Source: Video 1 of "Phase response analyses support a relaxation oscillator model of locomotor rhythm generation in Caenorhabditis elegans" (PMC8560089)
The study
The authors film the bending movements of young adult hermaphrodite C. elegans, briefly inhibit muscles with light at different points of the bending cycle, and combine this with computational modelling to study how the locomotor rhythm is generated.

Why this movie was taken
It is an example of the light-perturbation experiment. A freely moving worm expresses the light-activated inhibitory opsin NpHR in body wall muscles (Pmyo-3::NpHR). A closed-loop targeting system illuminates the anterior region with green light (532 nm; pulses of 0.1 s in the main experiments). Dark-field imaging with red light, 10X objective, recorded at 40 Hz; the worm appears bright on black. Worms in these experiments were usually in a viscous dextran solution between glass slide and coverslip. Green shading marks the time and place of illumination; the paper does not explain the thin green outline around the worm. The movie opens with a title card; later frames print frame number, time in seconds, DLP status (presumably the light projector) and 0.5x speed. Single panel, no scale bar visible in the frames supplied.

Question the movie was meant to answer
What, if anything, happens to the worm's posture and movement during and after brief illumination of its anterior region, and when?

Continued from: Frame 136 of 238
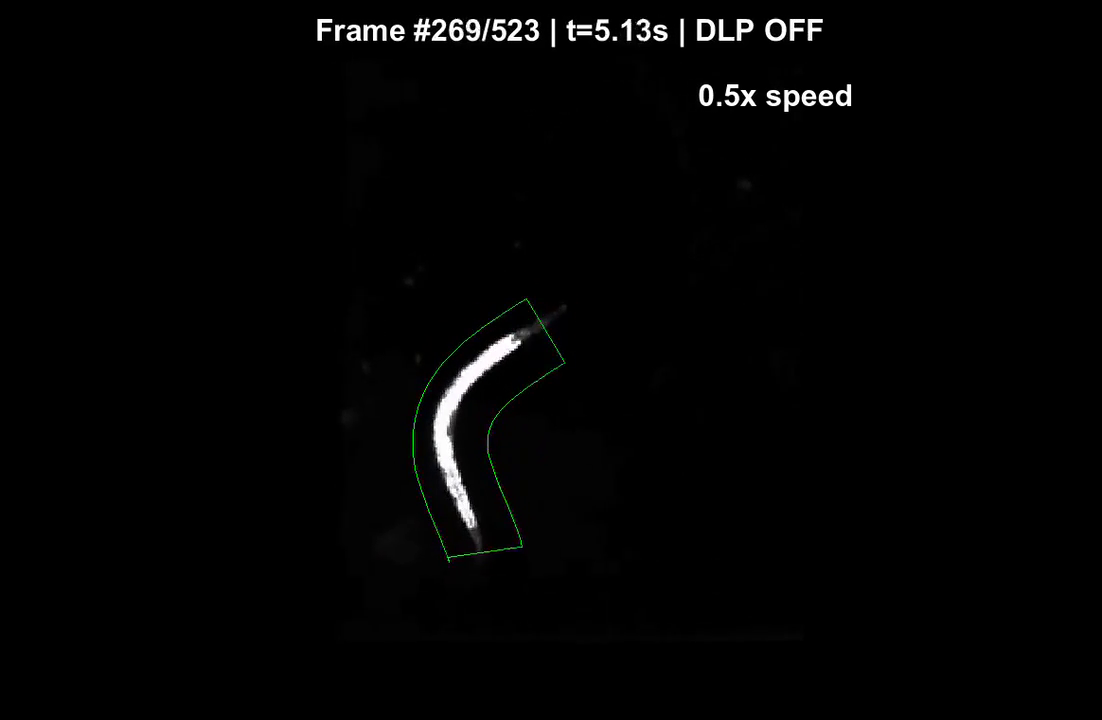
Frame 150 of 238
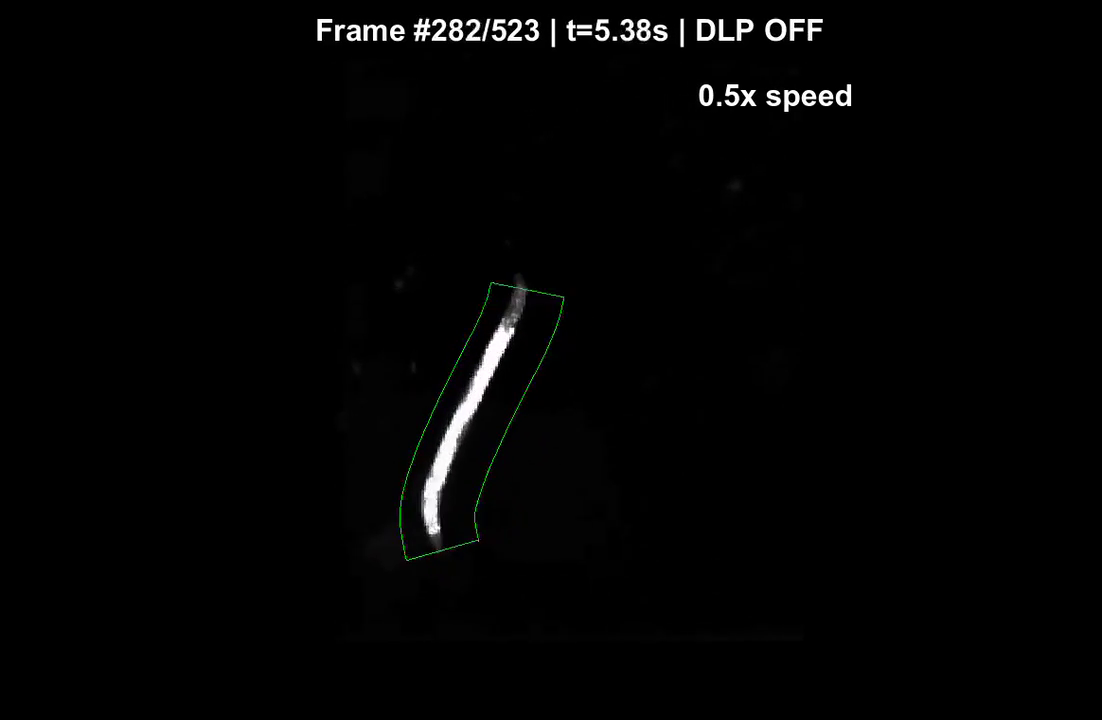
The worm restarts bending at its head, but weakly and late. For about 0.1 s after the light ends, head and neck stay nearly in line. The head tip then tilts outward from about 5.25 s and grows into a shallow counter-bend by 5.38 s. The neck lingers near zero curvature and reverses only at about 5.31 s, roughly 0.18 s later than one baseline cycle (0.94 s) after its last such reversal. This stall, more than the unbending itself, is where the worm departs from its baseline.

Meanwhile, the old bend moves from midbody into the posterior, and midbody straightens at about 5.40 s, close to its baseline schedule. With the head late and the body on time, everything from a quarter to two-thirds of the way back straightens within about 0.05 s, where the previous wave took about 0.3 s to cross that stretch. The unlit body has therefore not waited for a normal head bend. Other work found that posterior segments can keep oscillating when anterior muscle is inhibited [PMC5780042], but passive spring-back would also straighten the midbody.

Muscle force probably recovers after the pulse as NpHR stops pumping and chloride is cleared, while viscous drag slows its return as curvature. A delayed neural switch and a timely command to weakened muscle would look alike here; only a delay persisting into later cycles would indicate a shifted rhythm.

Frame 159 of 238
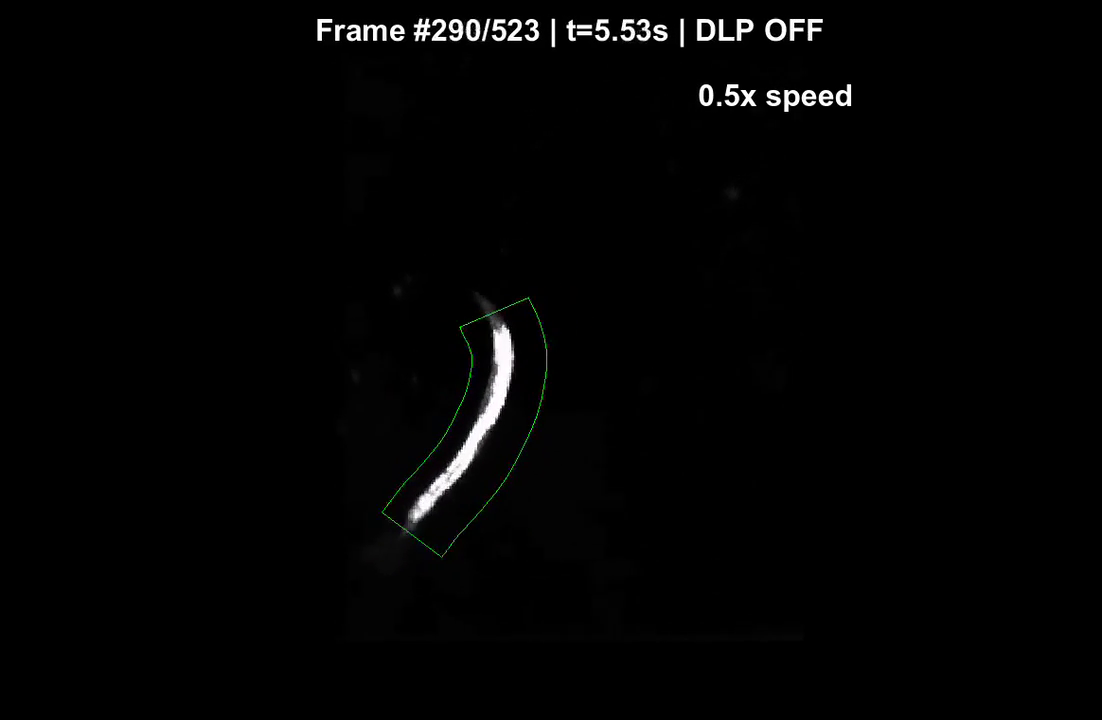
The worm rebuilds a full neck bend, showing that the illuminated muscle can again generate curvature about 0.4 s after the pulse. The shallow counter-bend deepens steadily from 5.38 to 5.53 s, reaching about the curvature the neck had one cycle earlier, and spreads into the anterior body. The old opposite bend meanwhile runs out at the tail, leaving the posterior almost straight and the worm in a broad C. Muscle on the inside of the new bend is probably regaining tension as chloride is cleared, with GABAergic relaxation opposite.

Front and back now disagree about timing. The posterior straightens at about 5.54 s, on schedule for a 0.94 s cycle, and the midbody has already begun to curve the new way. The neck reached its full counter-bend about 0.2 s behind schedule, so the usual delay between neck and midbody has nearly vanished. The unlit body is thus not simply receiving the restarted bend as it received earlier ones; its own rhythm, or coupling that does not need a strong head bend, probably carried it through this half-cycle. The head tip still curves with the bend, whereas it had begun turning outward at the comparable stage near 4.53 s. The next outward tilt will be a better test of whether the rhythm has shifted.

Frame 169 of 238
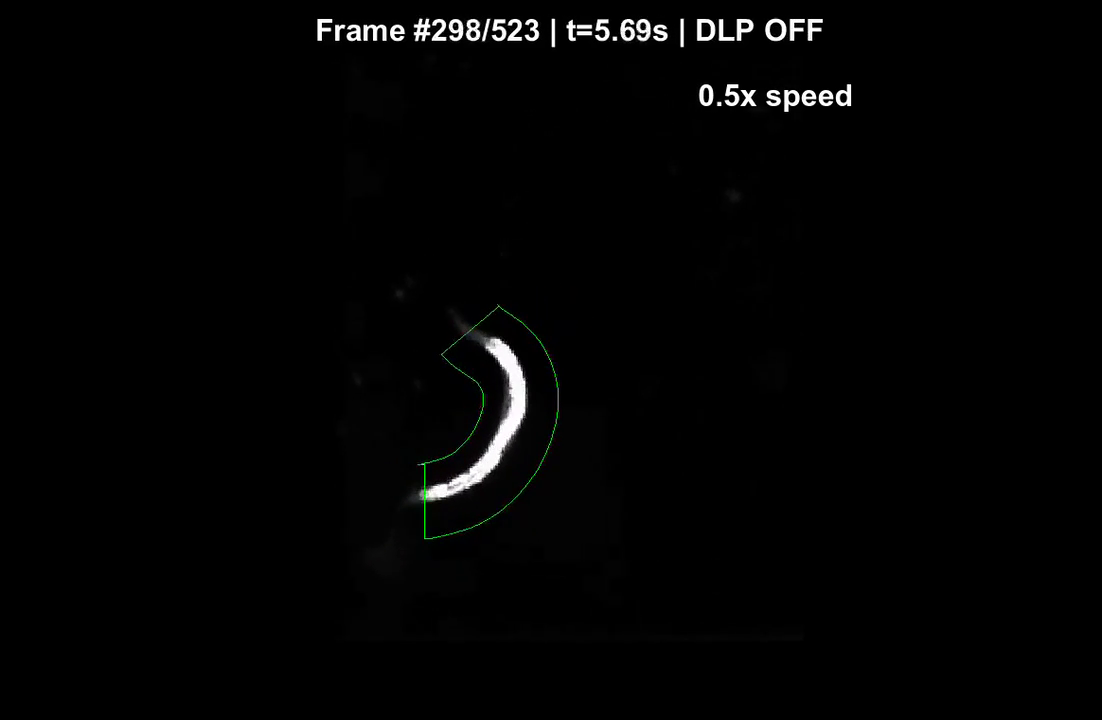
The worm spreads the restarted half-cycle over its whole body, so muscle on the same side is probably dominant from neck to posterior. The anterior bend moves to about a third of the way along and becomes deeper than the same bend one cycle earlier, and the nearly straight posterior, which was never illuminated, curls the same way, especially after about 5.57 s, closing the broad C into a deep one. The illuminated muscle has therefore recovered enough to take part in a strong bend. At baseline a second, opposite bend would by now be entering the anterior; here the late head has let one half-cycle occupy nearly the whole animal.

The awaited outward tilt of the head tip is starting: from about 5.57 s the tip no longer follows the neck's inward curve, and it points slightly outward by 5.69 s. Tip reversals near 4.43 and 4.94 s predicted one around 5.4 s, so the head switch is running 0.1 to 0.2 s late. The posterior, by contrast, matches its state only about 0.9 s earlier, so the delay belongs to the head and has not yet reached the tail. With so faint a tip and so few cycles, a lasting phase shift remains unproven.

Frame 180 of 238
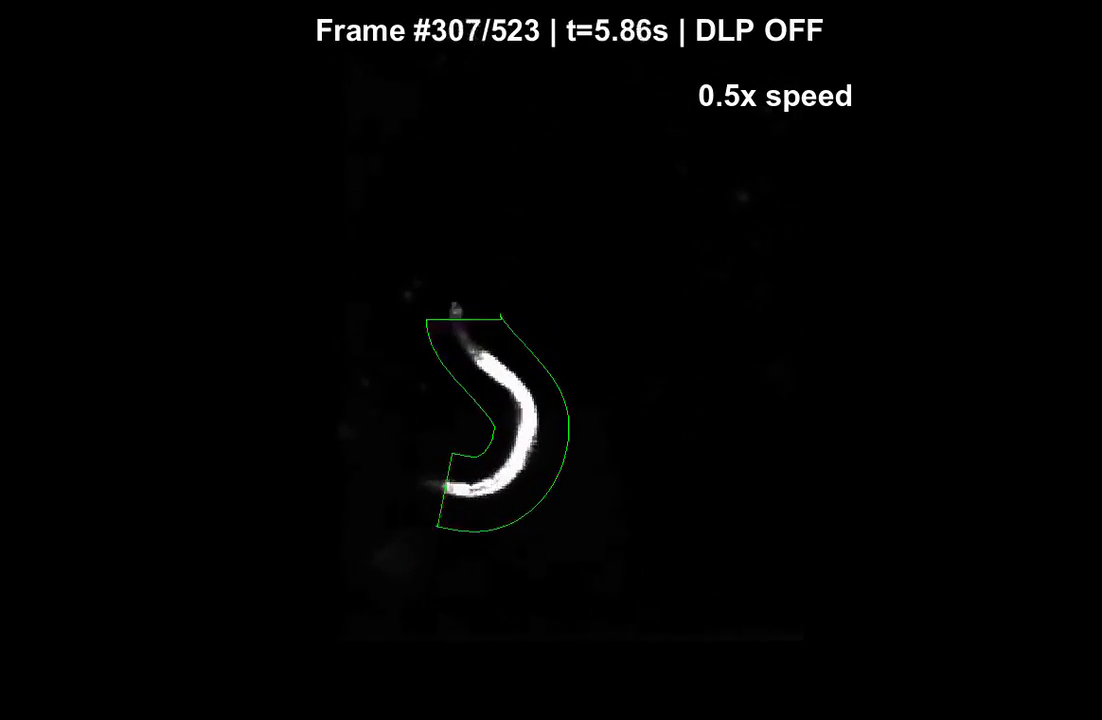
The worm completes the awaited head switch and starts the next half-cycle, showing that its rhythm generator still alternates sides after the pulse. The outward tilt suspected at 5.69 s persists and grows steadily, so by 5.86 s head and front of the neck form a clear counter-bend. Muscle on the new inner side is probably gaining tension there, with inhibition relaxing the side that dominated before. The deep bend that followed the pulse moves through midbody into the posterior, which curls more tightly than in the previous cycle although its muscle was never illuminated.

The lag depends on where it is read. At the front of the neck this switch comes only about 0.1 s later than two baseline half-cycles would predict, but a third of the way back the old bend has not yet reversed by 5.86 s, about 0.15 to 0.2 s behind schedule. The new bend is therefore entering the body more slowly than usual, perhaps because the previous bend is so deep. A delay that survives into a second head switch favours a shifted rhythm over transient muscle weakness, but normal cycle-to-cycle variation could be as large.

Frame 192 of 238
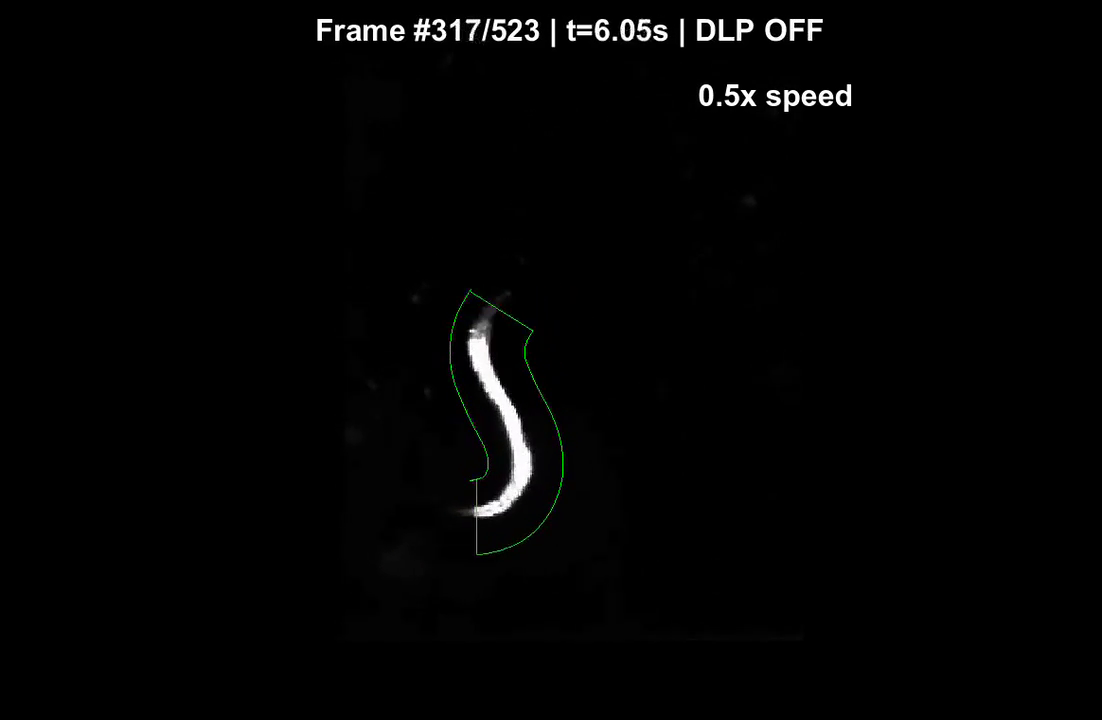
The worm carries its new half-cycle from the head into the neck and anterior body, restoring the front-back opposition of its baseline rhythm. From 5.86 to 6.05 s the head swings steadily across and the region just behind it begins to curve the same way. The midbody begins to straighten as the older bend moves into the posterior third, turning the C into an S. Muscle on the head's new inner side is probably shortening against relaxed opposing muscle, while the posterior still expresses the previous half-cycle. The once-inhibited anterior therefore again launches bends and hands them tailward.

The pulse's effect now reaches the unlit body. The midbody has held the same bend for about 0.65 s, when its previous half-cycle on this side lasted about 0.43 s, and near 5.97 s the posterior half is curled through about 120 degrees, twice its baseline maximum. The anterior most resembles its state near 4.9 s, nearly 1.2 s ago rather than one 0.94 s cycle, so a lag of about 0.2 s is present along the body. A lasting phase delay would mean the rhythm generator registered the lost muscle output, but one worm with few baseline cycles cannot exclude ordinary variation.

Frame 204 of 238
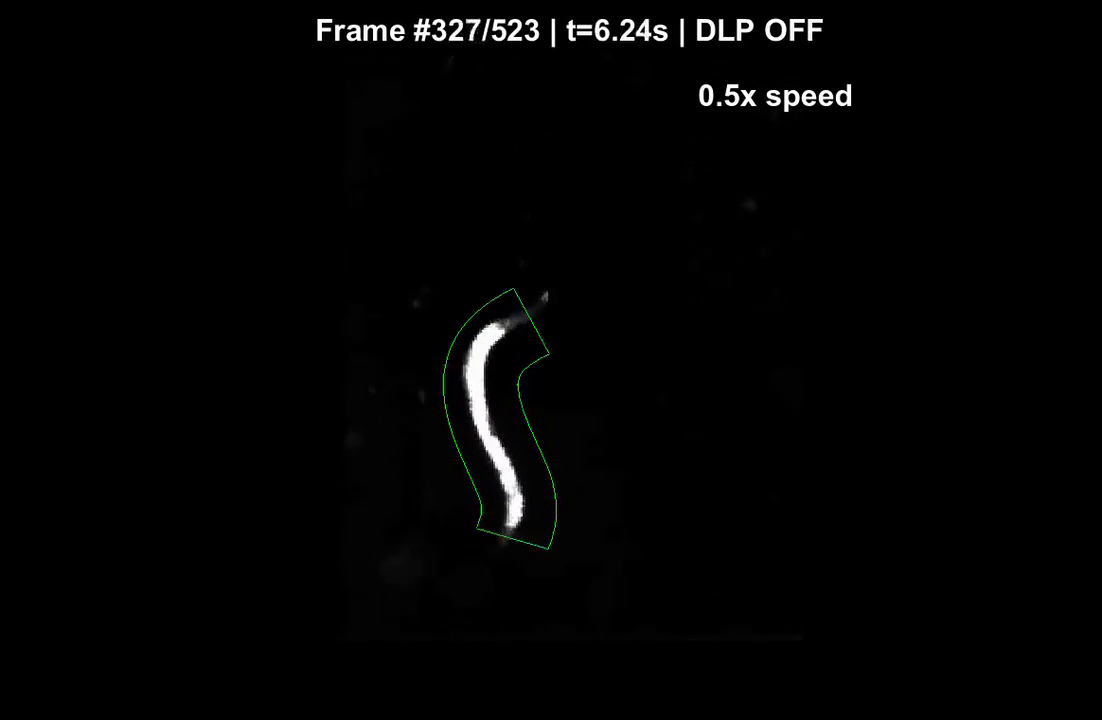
The worm carries its new half-cycle from the neck through the anterior third while the previous one runs out toward the tail, so the bending wave keeps passing from once-inhibited muscle into muscle that was never lit. From 6.05 to 6.24 s the bend settles about a quarter of the way back at full depth, probably held by inner-side muscle while GABAergic input relaxes the opposing side. The tight posterior hook opens to less than half its curvature.

From about 6.15 s the faint head tip tilts outward, starting the next switch, and the neck in front of the bend is already opening. The front of the worm now resembles its state just after 5.0 s, when the light arrived, with the head bent to the same side, about 1.15 to 1.2 s ago against 0.94 s for a baseline cycle. The tip last reversed near 5.55 s, so this half-cycle took nearly 0.6 s, longer than the 0.45 to 0.5 s seen before the pulse. The lag therefore arose around the pulse, but the rhythm has not returned fully to its earlier tempo, so slower cycling adds to any phase delay. Both timings rest on subtle tilts in one worm.

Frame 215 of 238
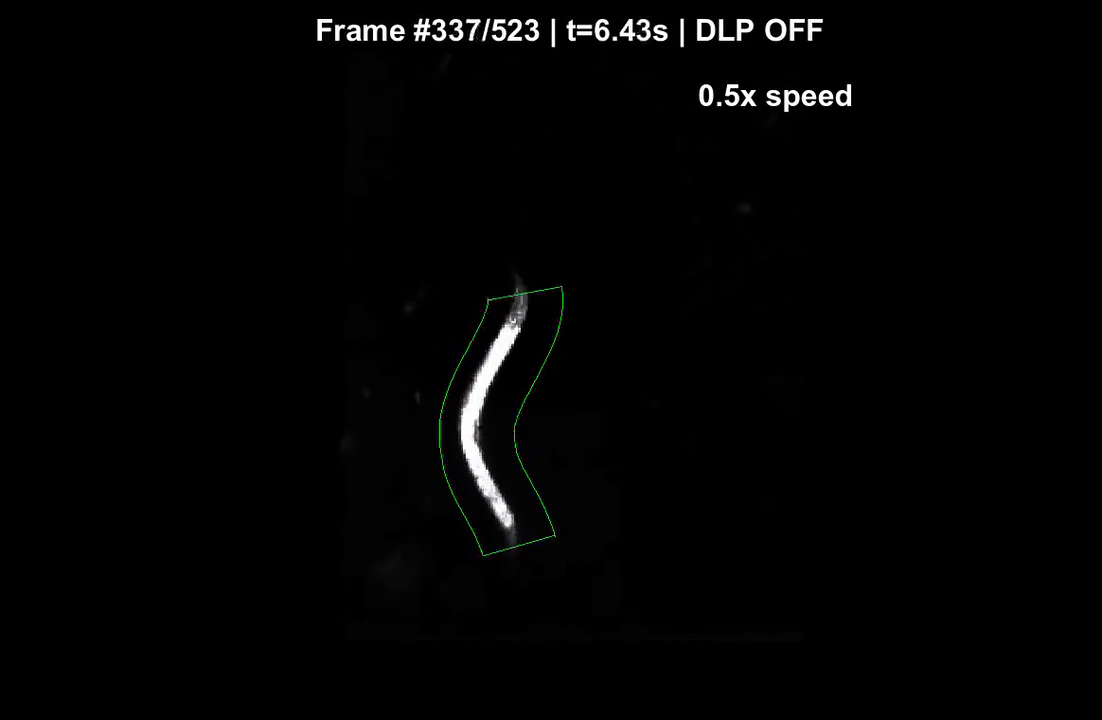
The worm makes a spontaneous head switch that serves as a useful comparison for the illuminated one. The outward tilt that began near 6.15 s grows by 6.32 s into a distinct turn of the tip, and by 6.43 s the head is clearly counter-bent and the neck has reversed its curve. Muscle on the head's new inner side has probably become dominant. Behind it, the previous bend moves from the anterior third to midbody, while the tail's remaining opposite bend flattens.

The neck here passes from moderately bent one way to equally bent the other way in about 0.20 s, close to the 0.15 s of the first switch on this side, before the pulse. With light on, the same passage took about 0.37 s, because the neck paused near straight. The stall therefore belongs to the illuminated switch and accounts for most of the lag. Since then this stretch of the cycle has taken about 1.0 s at the neck and 1.05 s just behind it, slightly longer than the 0.94 s baseline, so the lost time has not been recovered and has grown a little, to roughly 0.25 s. That supports a phase delay, with some slowing, though from only one pulse.

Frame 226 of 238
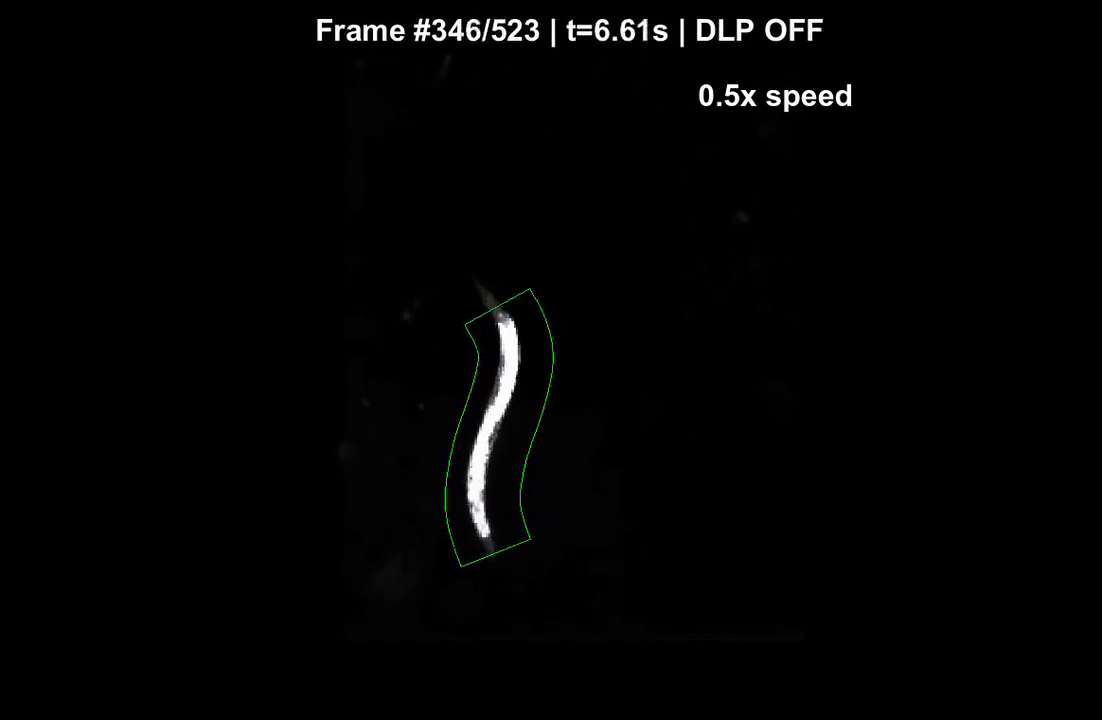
The worm carries its spontaneous head switch into the neck, restoring the front-back opposition of its baseline rhythm. From 6.43 to 6.61 s the counter-bend moves off the head into the neck and the region behind it, while the older bend moves from midbody into the posterior third and leaves the midbody nearly straight. Muscle is probably dominant on opposite sides front and back.

After the pulse, at a similar stage of the neck bend, the older bend had already almost run out at the tail, leaving a broad C. The head had probably fallen behind a body wave that kept travelling; here the two are back in their usual spacing, so the mismatch was temporary.

This S almost repeats the one near 4.48 s, about 2.13 s ago rather than the 1.88 s expected for two baseline cycles, so the worm is now about 0.25 s late along its whole length. The anterior's last full half-cycle took about 0.53 s, against 0.45 s before the pulse, so slower natural cycling contributes to that figure.

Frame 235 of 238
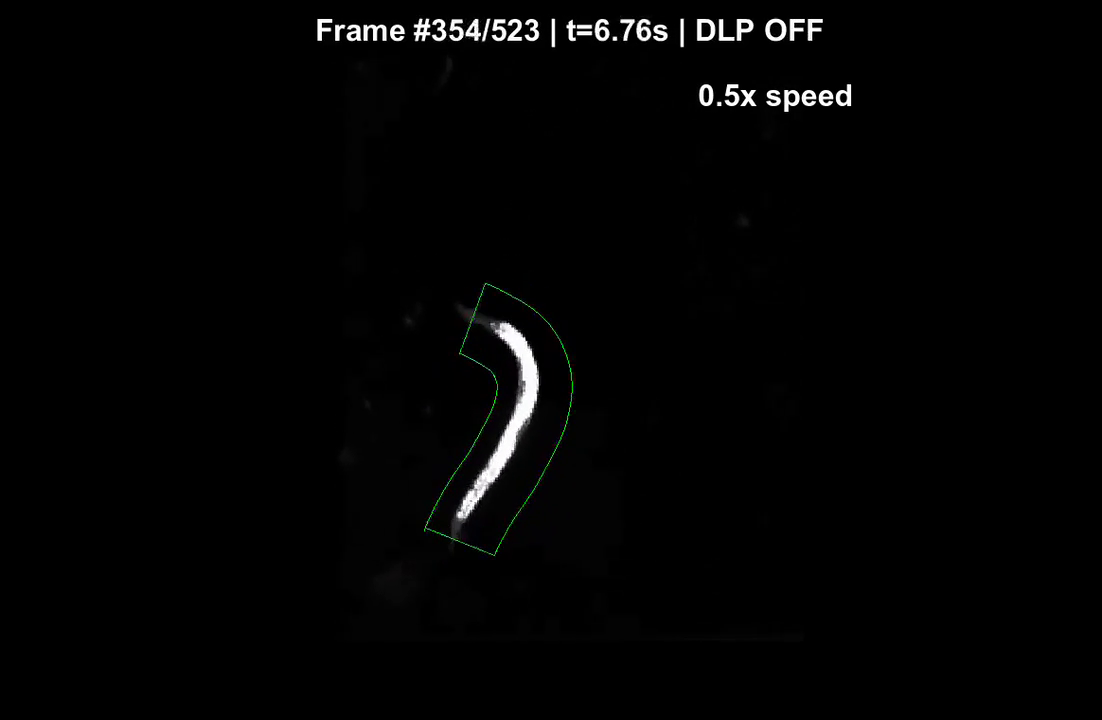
The worm moves its newest half-cycle from the neck into the anterior third while the previous one runs out at the tail, so bending waves again pass from the once-inhibited muscle to the never-lit muscle in ordinary sequence. From 6.61 to 6.76 s the bend deepens steadily, past the depth it had on this side before the pulse, and the posterior straightens until only the tail tip keeps a trace of the old curve. Muscle inside the front bend is probably still shortening. From about 6.68 s the head tip points slightly outward, so the next switch has probably begun, although the tilt is small and not yet growing.

A similar posture with the same side bent came near 4.55 s, about 2.2 s ago, where two baseline cycles would take about 1.9 s. The lag of roughly 0.25 to 0.3 s is larger than just after the pulse, and the half-cycles since then have been somewhat long, so a delay at the pulse and slower, deeper bending afterwards both contribute. If sensed curvature triggers switches, unbending the anterior could have postponed the threshold and delayed the rhythm, and deeper bends would also take longer to reverse. One pulse in one worm cannot separate these.

